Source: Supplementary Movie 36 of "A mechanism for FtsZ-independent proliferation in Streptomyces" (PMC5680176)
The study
The authors compare wild-type Streptomyces venezuelae, a filamentous bacterium, with a mutant lacking the cell division gene ftsZ. They use time-lapse microscopy to ask how the bacteria respond to damage and resume growth.

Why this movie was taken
It belongs to a set (Movies 36-40) following DivIVA, a protein involved in hyphal growth, fused to the red fluorescent protein mCherry. Wild-type spores or mutant mycelial fragments were loaded into a CellASIC ONIX microfluidic chamber and grown in TSB medium at about 32 °C. The available text does not say which strain this movie shows; wild type from spores is likely but unsure. Single panel: red is DivIVA-mCherry (500 ms exposure); blue is presumably the transmitted-light image, in which cells look dark. The large fixed shapes are not identified by the paper. There are 12 frames. Images in the study were taken every 5-15 min; the interval here is not known. No clock is printed, and the length of the magenta scale bar is not given.

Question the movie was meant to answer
Where is DivIVA-mCherry found in the cells over time, and how does its distribution relate to their growth?

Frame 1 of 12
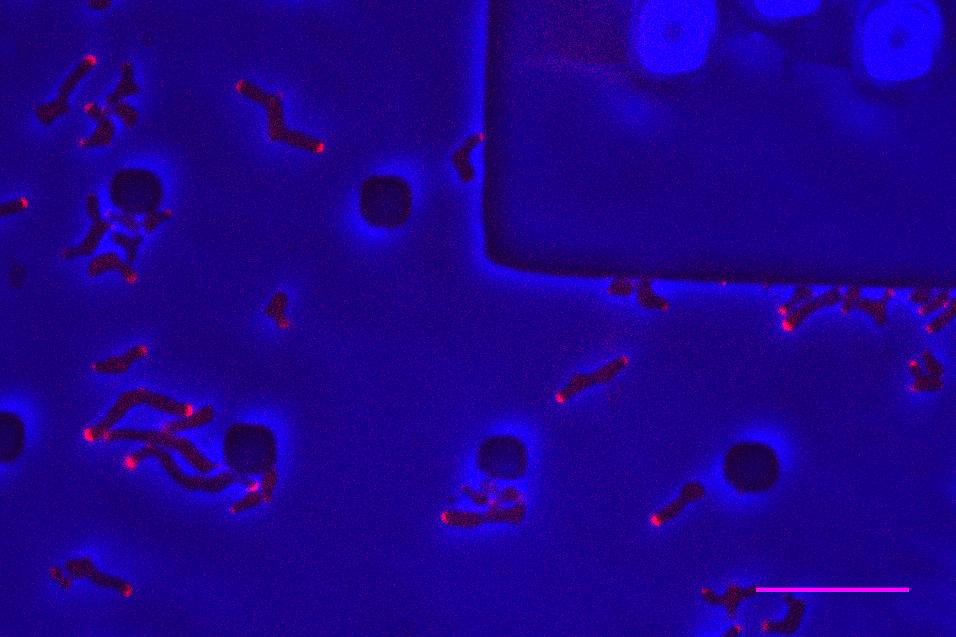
Streptomyces hyphae grow by building new wall at their tips, and most of these short filaments already carry DivIVA-mCherry where that growth would be expected. From other work, DivIVA is a coiled-coil protein that gathers on strongly curved membrane at the pole. There it organises a complex that directs peptidoglycan synthesis, so the tip extends while the older side wall stays largely inert. New DivIVA foci on the flank normally precede branches. FtsZ does a separate job, building the cross-walls that divide a hypha into compartments and limit loss when one is damaged. The movie can test whether DivIVA-marked sites are the ones that elongate, and whether new sites appear elsewhere.

At this point the cells are short, separate and often bent or forked, and the DivIVA signal is concentrated in compact caps at their ends. Some cells have a cap at both ends, suggesting two potential growth poles. Others have one bright cap and a dim or unmarked opposite end, which may be an old spore end or a broken end. Fainter signal fills the cell bodies, perhaps unassembled protein or autofluorescence. These shapes could be young germlings or mycelial fragments, so they do not settle the strain. A single frame shows polarity, not yet growth.

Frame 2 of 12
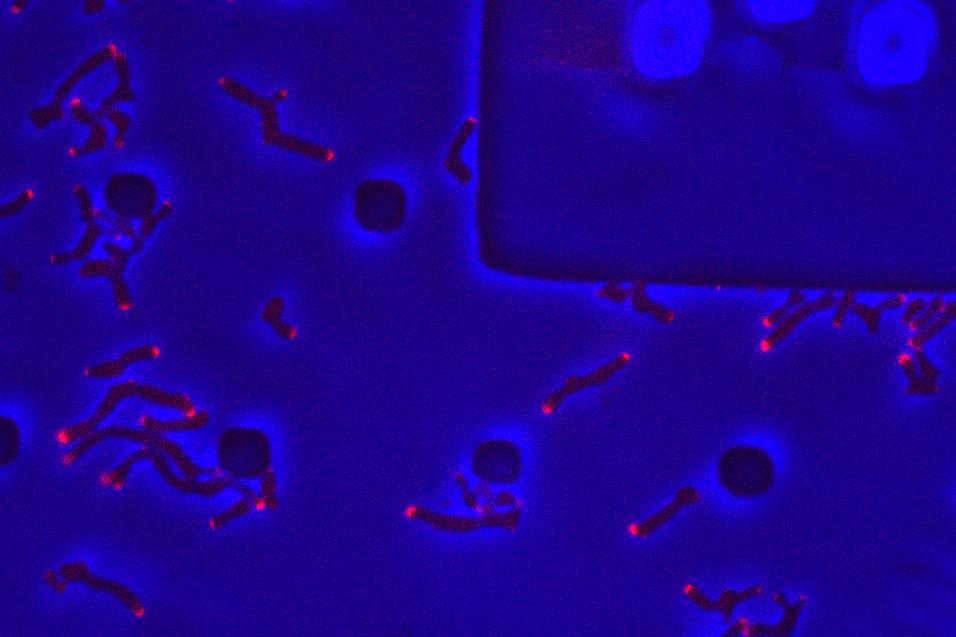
The hyphae are elongating by polar growth, and the DivIVA-marked ends are the ones that advance. Allowing for a small drift of the whole field, isolated filaments with one cap lengthen only at that end, while the unmarked end stays where it was. Filaments capped at both ends extend both ways. DivIVA-mCherry stays at the advancing apex, as expected if the complex keeps directing wall insertion at the tip. Rates differ: the filament under the central pillar gains noticeably more length than most.

New poles are also appearing. The upper forked filament had only a faint DivIVA patch on the flank of its bend; a short branch now protrudes there with a focus at its end, so marking came before visible outgrowth. In the lower-left cluster, one formerly single cap now appears as two neighbouring foci. This may be a polarisome splitting, which in other Streptomyces leaves behind DivIVA that seeds branches, but an overlapping tip is possible.

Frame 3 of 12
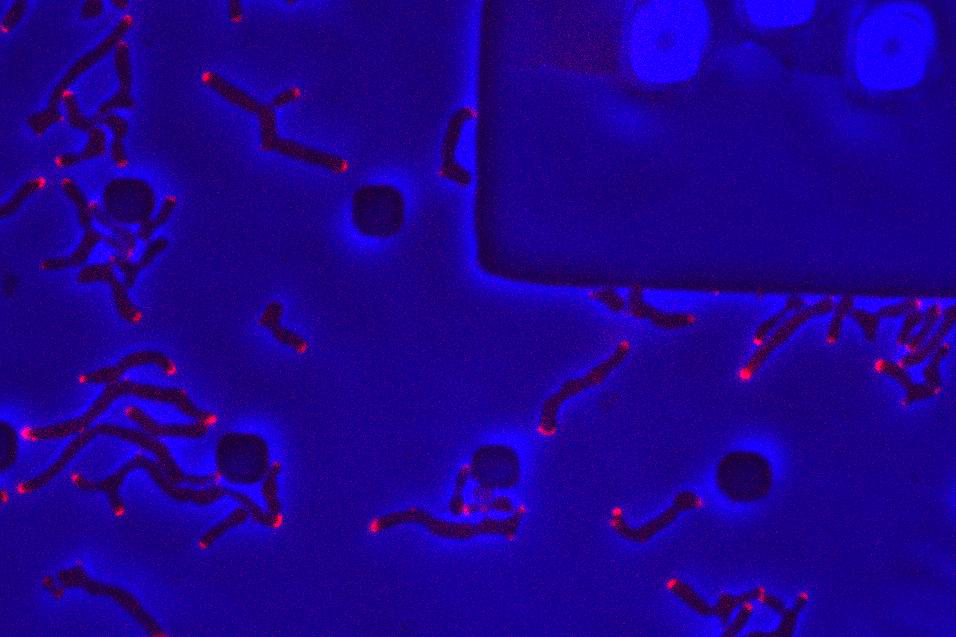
The hyphae are multiplying their growth sites as well as extending the existing ones. In the lower-left cluster, the paired foci have moved apart, each at the end of its own arm on a shared stem. This makes an overlapping tip unlikely and supports one growth zone having become two, probably by the DivIVA cluster splitting at or just behind the apex. The flank branch on the upper forked filament has also lengthened with its focus still at the end, so it is a working pole.

DivIVA is now assembling on older, previously unmarked parts too. Faint foci appear at the blunt rear ends of the filament beside the lower-right pillar and the one under the central pillar, and on the bent cell beside the large block. Their small size suggests recent assembly, and outgrowth there is still slight. By contrast, the small isolated cell still extends only from its marked end. An unmarked end is therefore inactive for now, but not necessarily permanently.

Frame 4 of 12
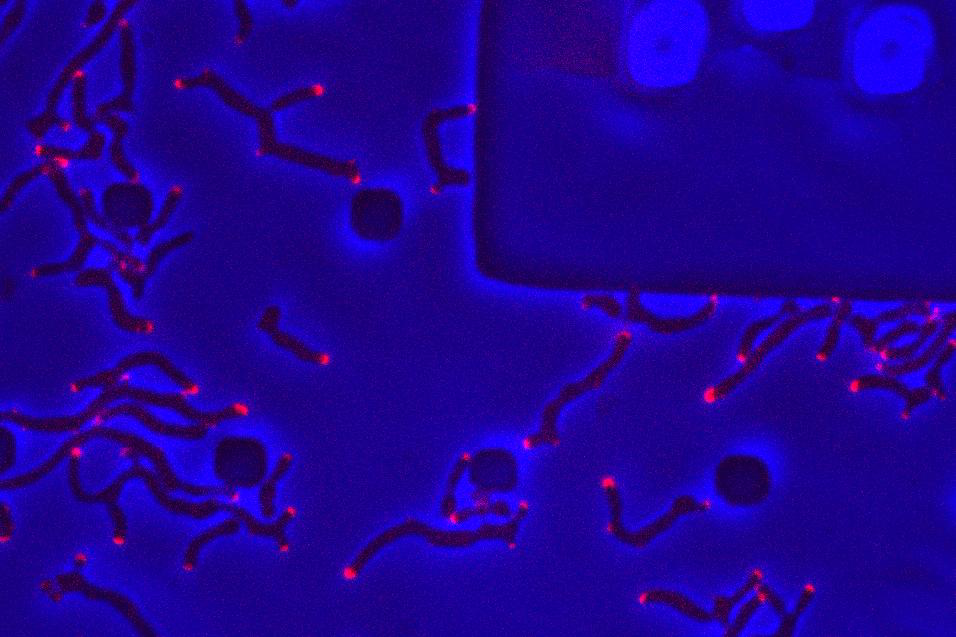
The hyphae are converting tip growth into branching, with DivIVA left behind or divided at the apex and then seeding new poles. Several advancing ends now fork with a focus on each arm, clearly in the filament below the large block, whose doubled cap has separated onto two short prongs, and in the hypha beside the lower-left pillar. Division need not be equal: the filament beside the lower-right pillar has sent one strong arm off at a sharp angle under a bright cap, leaving a weak focus at the bend. The upper forked filament likewise turned at its left end and left a small focus on the outside of the turn, a possible branch site.

The faint foci from the last frame show mixed outcomes. The one on the bent cell beside the block now caps a short outgrowth, while the blunt ends beside the lower pillars have advanced only slightly. The small isolated cell still grows from its marked end alone, so DivIVA continues to predict where elongation occurs.

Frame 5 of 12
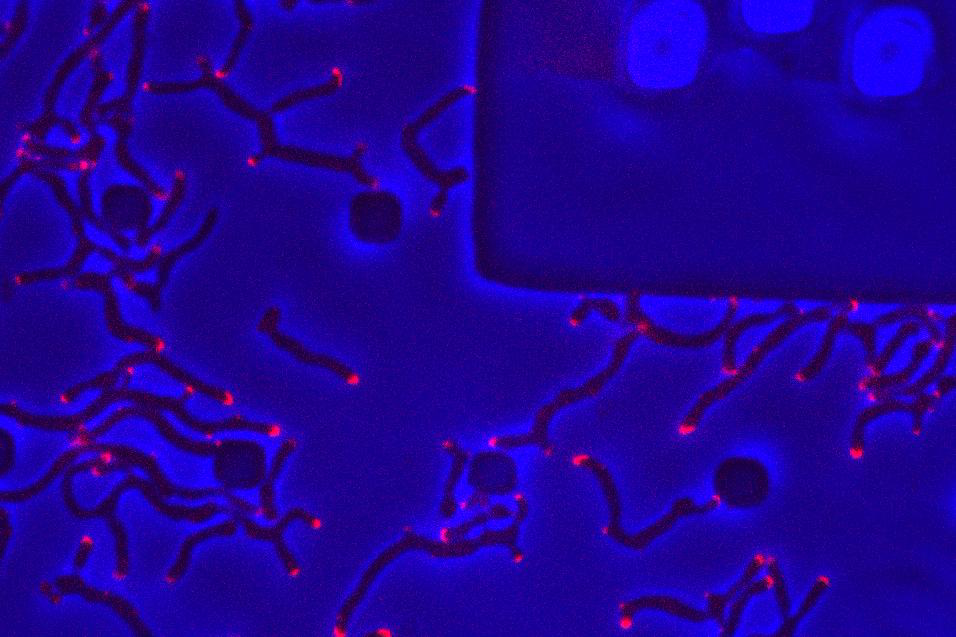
The hyphae are now turning weak DivIVA foci left behind earlier into working branches. On the upper forked filament, the remnant at the turn caps a new prong, the flank focus below the fork has pushed out a short bud, and the far end now carries two arms. This order, focus then outgrowth, supports leftover DivIVA seeding poles. Timing varies: the remnant at the bend beside the lower-right pillar remains silent.

Sister poles also compete unequally. Below the large block, the more strongly marked arm of the fork has lengthened much more than the other, perhaps because it holds more DivIVA. In the lower-left cluster, two foci now lie side by side at the curling arm, but they most simply cap two different poles: the arm's own apex, and a branch from a flank focus on the bend behind it, growing the opposite way.

One exception is the hypha beside the upper-left pillar, whose end lengthened clearly without a distinct focus. Its tip signal stays barely above background although the hypha looks sharp and a neighbouring tip is brightly capped. Its DivIVA-mCherry is therefore probably sparse rather than out of focus, and a dim tip is not proof of an inactive one.

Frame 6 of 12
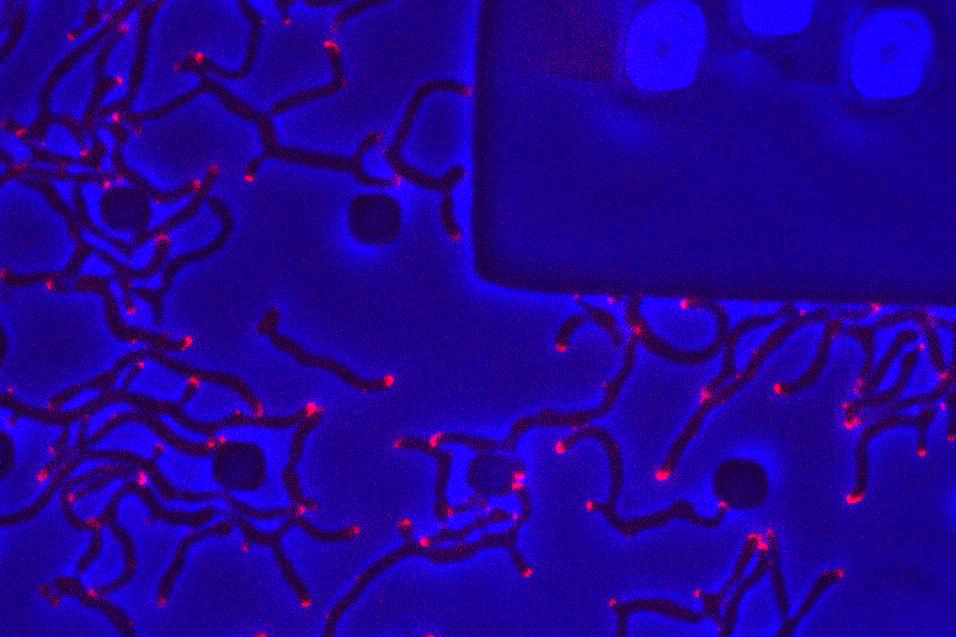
The hyphae are still turning dormant DivIVA deposits into growing poles. The weak remnant at the bend beside the lower-right pillar, silent until now, caps a clear new branch, so that focus was delayed rather than inactive. In the lower-left mesh, a flank focus now tips a side branch, and a fainter deposit has pushed out a bud. The curling apex and the flank branch facing it have passed each other, each still led by its own focus.

Established poles keep extending while older wall stays quiet: the small isolated cell lengthens only from its capped end, and the upper fork's right arm turns sharply with DivIVA still at its apex.

Blocked tips now bend the hypha behind them. The bent cell keeps its capped upper tip against the block while its older shaft has moved further out, to about six or seven hyphal widths from the wall, as expected if growth at a pinned tip buckles the cell. The dim-tipped hypha beside the upper-left pillar also lengthened again, and its end now hooks onto a neighbour while older wall behind it has shifted sideways. This is probably buckling too, although curved tip growth would look similar. Crowding may increasingly steer these hyphae.

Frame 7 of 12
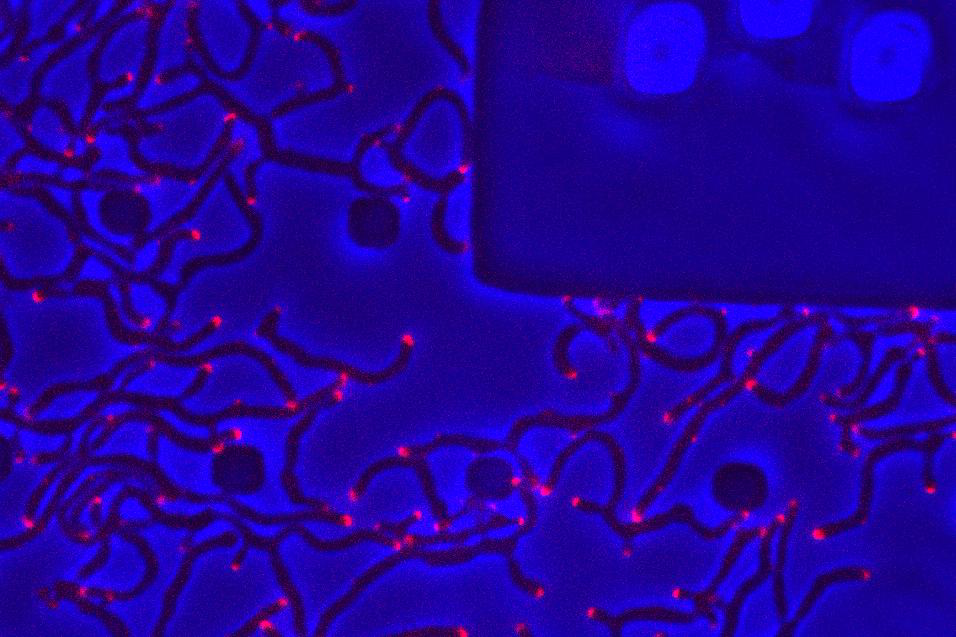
The hyphae keep converting DivIVA-marked flank sites into growing poles. Below the large block, the flank focus on the filament heading toward the lower-right pillar now caps a substantial side branch, while that filament's own apex has advanced until it meets another hypha. The flank branch on the upper fork lengthens behind its focus, and the fork's right arm now carries a new focus on the outside of its sharp bend, a possible future branch site.

The small isolated cell still grows mainly from its bright apex, which has curved, but its old end now carries faint DivIVA on a slightly longer stub. This suggests a second pole is beginning to assemble there.

Obstacles appear to redirect growth without stopping it: the bent cell's upper tip, pressed against the block since the first frame, has now turned, so the end of its arched arm runs along the wall. The dim-tipped hypha has bowed further, with its end now against its neighbour, which fits buckling, though steered tip growth remains possible.

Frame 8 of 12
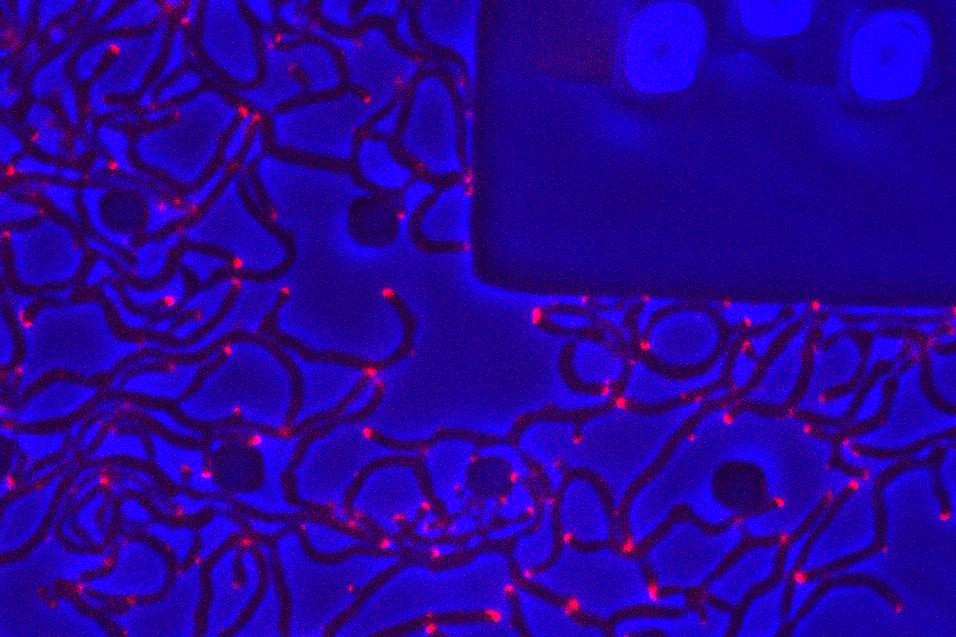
The hyphae are still adding poles, and the clearest case is the small isolated cell. The faint DivIVA at its old end has become a compact cap on a lengthened outgrowth, so the cell now grows from both ends while its first apex keeps curling. An end that was silent for several frames thus began clear elongation after DivIVA assembled there. A small new focus also sits on the outer side of the curve behind the first apex, a possible branch site.

The same sequence repeats elsewhere. On the hypha left of the lower-centre pillar, the focus at the bend has grown out as a branch. At the lower edge of the block, a brightly capped hypha now emerges from the crowd into open medium.

The hypha beside the upper-left pillar bulges much further without a distinct focus on its outer curve, while its end stays against its neighbour. This favours buckling over steered tip growth: wall is probably still added at the blocked tip, pushing older wall sideways.

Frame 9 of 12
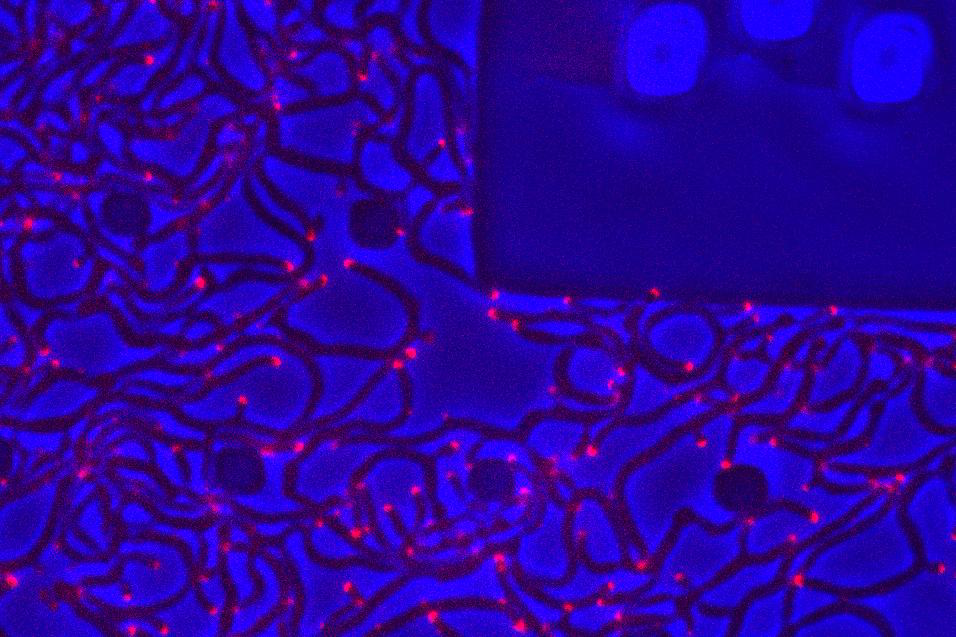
The hyphae are still turning DivIVA-marked flank sites into growing poles, most clearly around the lower-right pillar. A bright focus on the hypha just above it has become the cap of a straight branch that already reaches the pillar. A neighbouring flank focus and the one at a sharp bend now cap only short buds, as does the focus behind the isolated cell's first apex. This range fits poles starting at different times, probably as each DivIVA cluster gathers enough growth machinery.

Older poles keep advancing with their caps. The tip that emerged from beside this pillar has lengthened, and another below the block has curled around inside its own loop. The hypha that had entered open medium has nearly reached the block's corner, where it meets the bent cell's lower arm.

The bowed hypha beside the upper-left pillar keeps one smooth, unbroken curve that bulges further still, with its end against the same bundle of neighbours. The upper fork's flank branch now runs alongside it, and caps of other hyphae touch or cross it, but no distinct focus marks its own outer curve. Buckling behind a blocked end remains the better reading.

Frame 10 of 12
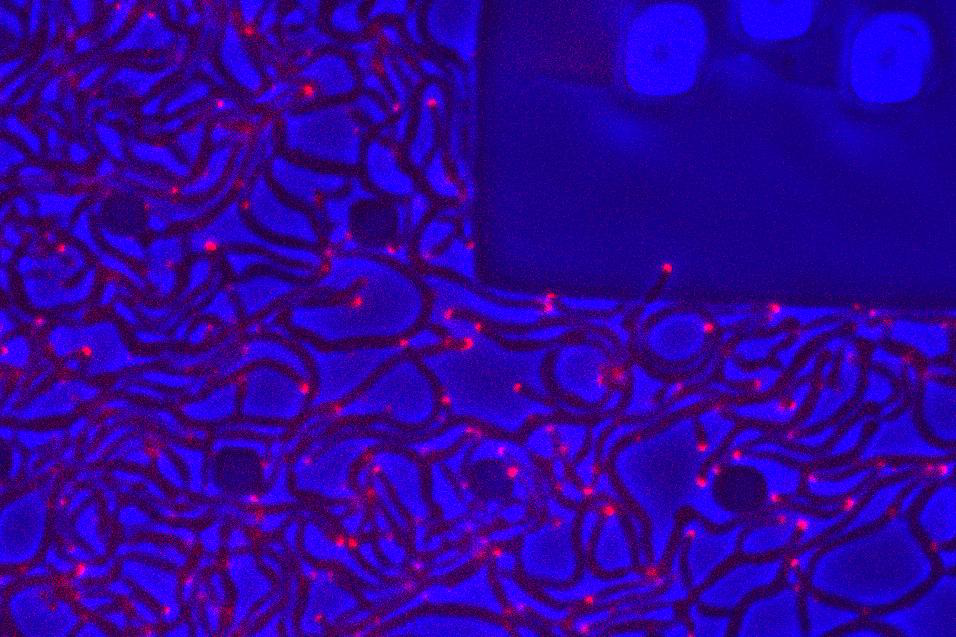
The hyphae are filling the last open space from several sides, and DivIVA still sits on the ends that advance. The bent cell's lower arm has rounded the block's corner and runs along its lower edge, passing hyphae that came the other way and now extend into the gap, so meeting another tip need not stop either pole. From the facing side, a bright-capped hypha of the lower-left mesh has crossed below the isolated cell into the gap, beside the isolated cell's own flank branch.

Marking again precedes outgrowth: a faint flank focus on the looped hypha below the block now caps a clear branch into the gap. Below the isolated cell, another hypha of the mesh bows outward and its weak flank focus has brightened, a possible next branch.

Older tips keep turning within their loops, and two more tips have pushed into the loop formed by the isolated cell. One capped hypha now projects past the block's lower edge into its outline. It has probably squeezed into a thin space above or below the block, since polar growth can exert considerable force, though simple overlap in depth is possible.

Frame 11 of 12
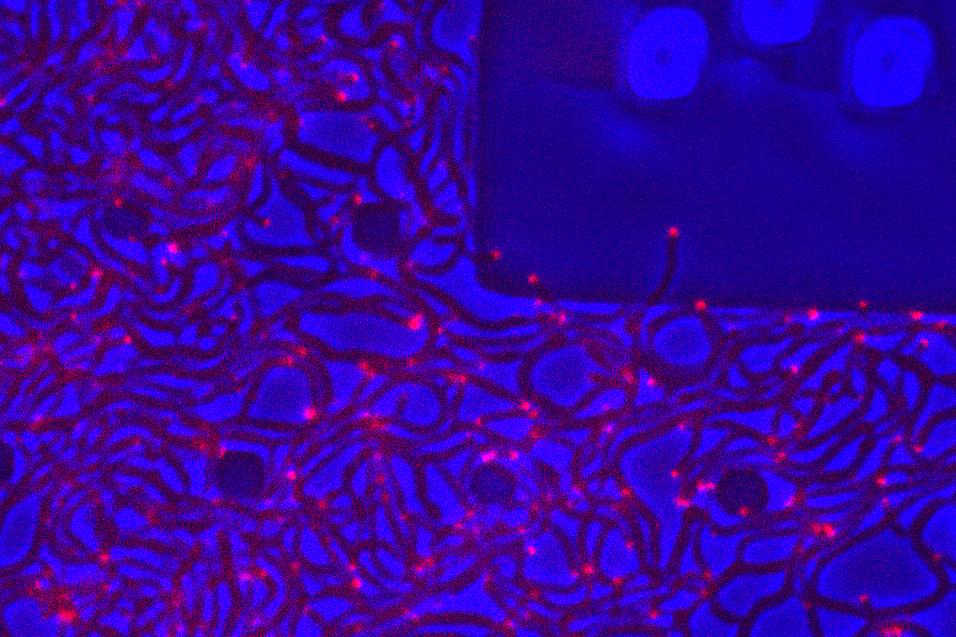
The hyphae are now crowded enough that growth at capped tips visibly displaces older wall. The isolated cell's loop has been pushed aside by about one hyphal width, and its open interior has narrowed as the hyphae that entered it lengthened to the loop's far wall. They end there in what looks like a larger, brighter DivIVA cluster. Two separately capped tips lay in this loop before, so the cluster is most simply two caps side by side rather than more DivIVA at one apex. The loop's side wall probably moves passively, pushed by neighbours whose own growth is confined to their tips.

The hypha under or over the block has extended further with DivIVA still at its apex, and two more foci now lie inside the block's outline near its corner. This favours tips entering a thin space there. Branches have also largely bridged the gap below the block.

In the upper-left mesh, filaments blur and overlap, suggesting growth into more than one layer. Weaker foci there may be out of focus, so they do not show that poles have stopped.

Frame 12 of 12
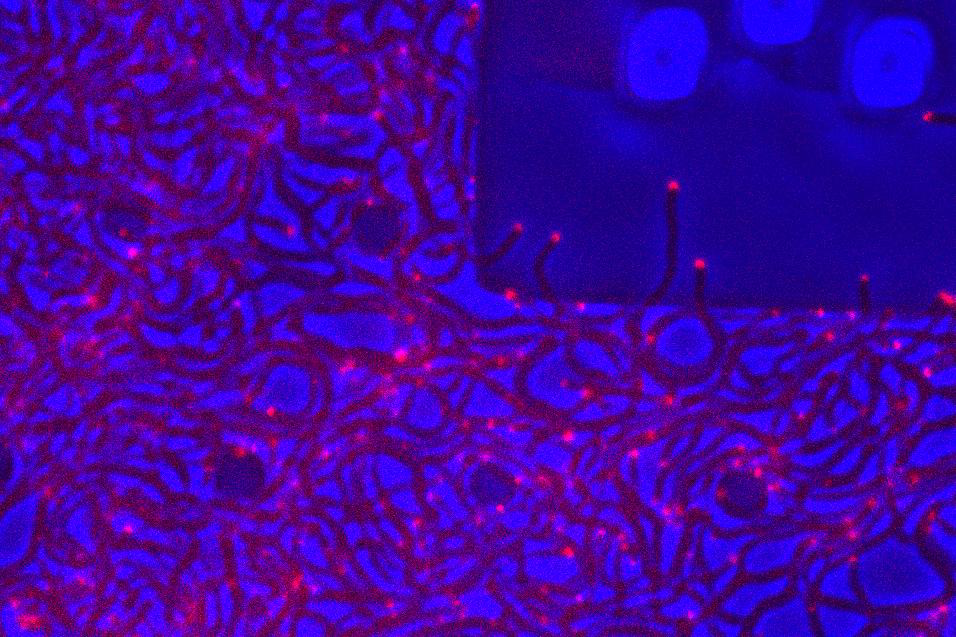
Polar growth is carrying hyphae beneath or above the block at several places, each led by a DivIVA-mCherry cap. The first hypha to enter has advanced several cell widths in a nearly straight line. The two foci near the corner and two along the lower edge have moved inward with visible hyphae behind them, and another capped hypha enters from the far side. Repeated entry makes a thin accessible space much more likely than chance overlap. Most of these tips run straighter than those in the mesh, perhaps because they meet no neighbours, although one near the corner bends on its own.

In the crowded mesh, growth continues but is hard to follow. The tip curling left of centre has swept across the bottom of its own loop. Inside the isolated cell's narrowed loop, a cap remains near the far wall and other foci crowd around it, so individual tips cannot be traced. Diffuse mCherry-channel signal has deepened over the mesh but not over the block, which fits stacked hyphae out of focus, through DivIVA-mCherry or autofluorescence.

Across the movie, DivIVA marks most growing apices and often precedes branches, while older wall is mainly bent. These images still do not identify the strain.

